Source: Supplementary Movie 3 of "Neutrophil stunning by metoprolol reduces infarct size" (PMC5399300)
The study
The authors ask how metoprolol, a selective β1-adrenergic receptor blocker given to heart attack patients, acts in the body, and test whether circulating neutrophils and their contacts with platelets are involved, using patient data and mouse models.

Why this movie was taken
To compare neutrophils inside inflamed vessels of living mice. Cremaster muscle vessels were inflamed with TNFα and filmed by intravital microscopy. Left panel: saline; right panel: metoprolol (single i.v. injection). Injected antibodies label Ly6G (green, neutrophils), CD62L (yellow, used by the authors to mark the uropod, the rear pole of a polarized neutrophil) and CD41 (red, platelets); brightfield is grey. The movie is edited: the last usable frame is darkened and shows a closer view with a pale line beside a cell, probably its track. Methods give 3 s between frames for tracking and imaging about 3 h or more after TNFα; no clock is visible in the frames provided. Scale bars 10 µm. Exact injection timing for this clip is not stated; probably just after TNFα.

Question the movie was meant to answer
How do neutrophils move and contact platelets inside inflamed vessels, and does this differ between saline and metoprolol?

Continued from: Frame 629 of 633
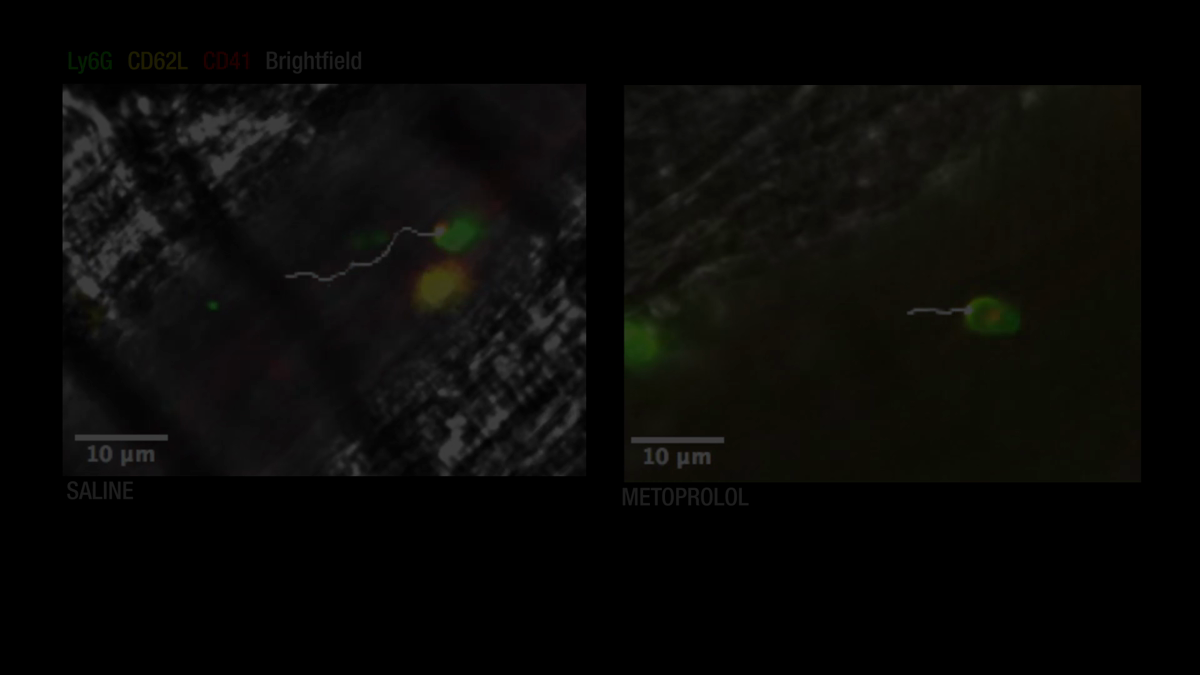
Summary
In TNFα-inflamed vessels generally, neutrophils roll on selectins, arrest through integrins, then crawl by actin-driven front extension and myosin-driven rear retraction. Here, both tracked neutrophils crawl while exchanging platelet contacts. The clip restarts near frames 129, 257, 377 and 505, so later passes are replays. In the pass from 257 the saline panel runs a few images ahead of metoprolol; in the others the panels are in step. Each full pass shows about 41 images, roughly 2 minutes if the stated 3 s interval applies.

The saline neutrophil turns repeatedly and covers about 18 µm net, mostly with its CD62L-rich uropod trailing. Its front extends before its rear catches up (frames 305–335). CD41 changes place on its front and flanks, then remains at the uropod (frames 335–371, 501).

The metoprolol neutrophil covers about 6–7 µm, beginning elongated and ending compact. CD41 at its front is repeatedly lost and renewed and ends as a central spot, while the CD62L rim stays strongest at the rear (frame 501). Two of its rounded neighbours roll away, one of them overtaking it (frames 291–305), while wall neutrophils stay arrested. In saline, a CD62L-bright, Ly6G-poor cell travels about 28 µm along the wall and stops (frames 1–81). Frames 623–629 are a fade-out.

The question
The movie answers partly. It shows clearly that neutrophils crawl rear-last and that platelets contact several parts of the cell (frames 279–371). In this pair, the metoprolol neutrophil moves a little over one-third as far in the same number of images (frame 501), about 3 against 9 µm/min at 3 s per image. It still polarizes, extends its front, retracts its rear and binds platelets, so slower movement is not explained by absence of any of these. Uropod contact looks more constant in saline: late in the crawl CD41 lies at the rear in 10 of 11 images, against 4 of 11 under metoprolol, although cell orientation could hide it there.

Whether metoprolol causes the difference is not answered. There is one tracked cell per vessel, the vessels differ in calibre and probably flow, and replays are not repeats. Many cells in matched vessels are needed.

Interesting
First, platelet contacts seem longer-lived at the saline uropod than at its front or flanks. L-selectin and PSGL-1 are known to gather in the neutrophil uropod (PMC2671458), and PSGL-1 there may hold platelet P-selectin. I am moderately confident of the pattern, but not of the mechanism. Measuring contact lifetimes by pole in three dimensions, with and without PSGL-1 blockade, would test it.

Second, small Ly6G-positive particles, some carrying CD41, drift, pause and briefly touch the tracked neutrophil in saline. They could be platelet-bound neutrophil fragments; in inflamed lung, platelets bound through PSGL-1 induce neutrophils to release vesicles that platelets take up (PMC5116072). Antibody aggregates are equally possible. Isotype controls and a genetic neutrophil reporter would separate these.

Third, the CD62L-bright, Ly6G-poor cell stops on the endothelium, and the tracked neutrophil later crawls past it, with CD41 appearing at its edge. It could be a lymphocyte or monocyte recruited at the same site. I am confident that it stops, but unsure of its identity or any influence on the neutrophil. Lineage markers, and comparison of neutrophil paths with and without such neighbours, would test this.

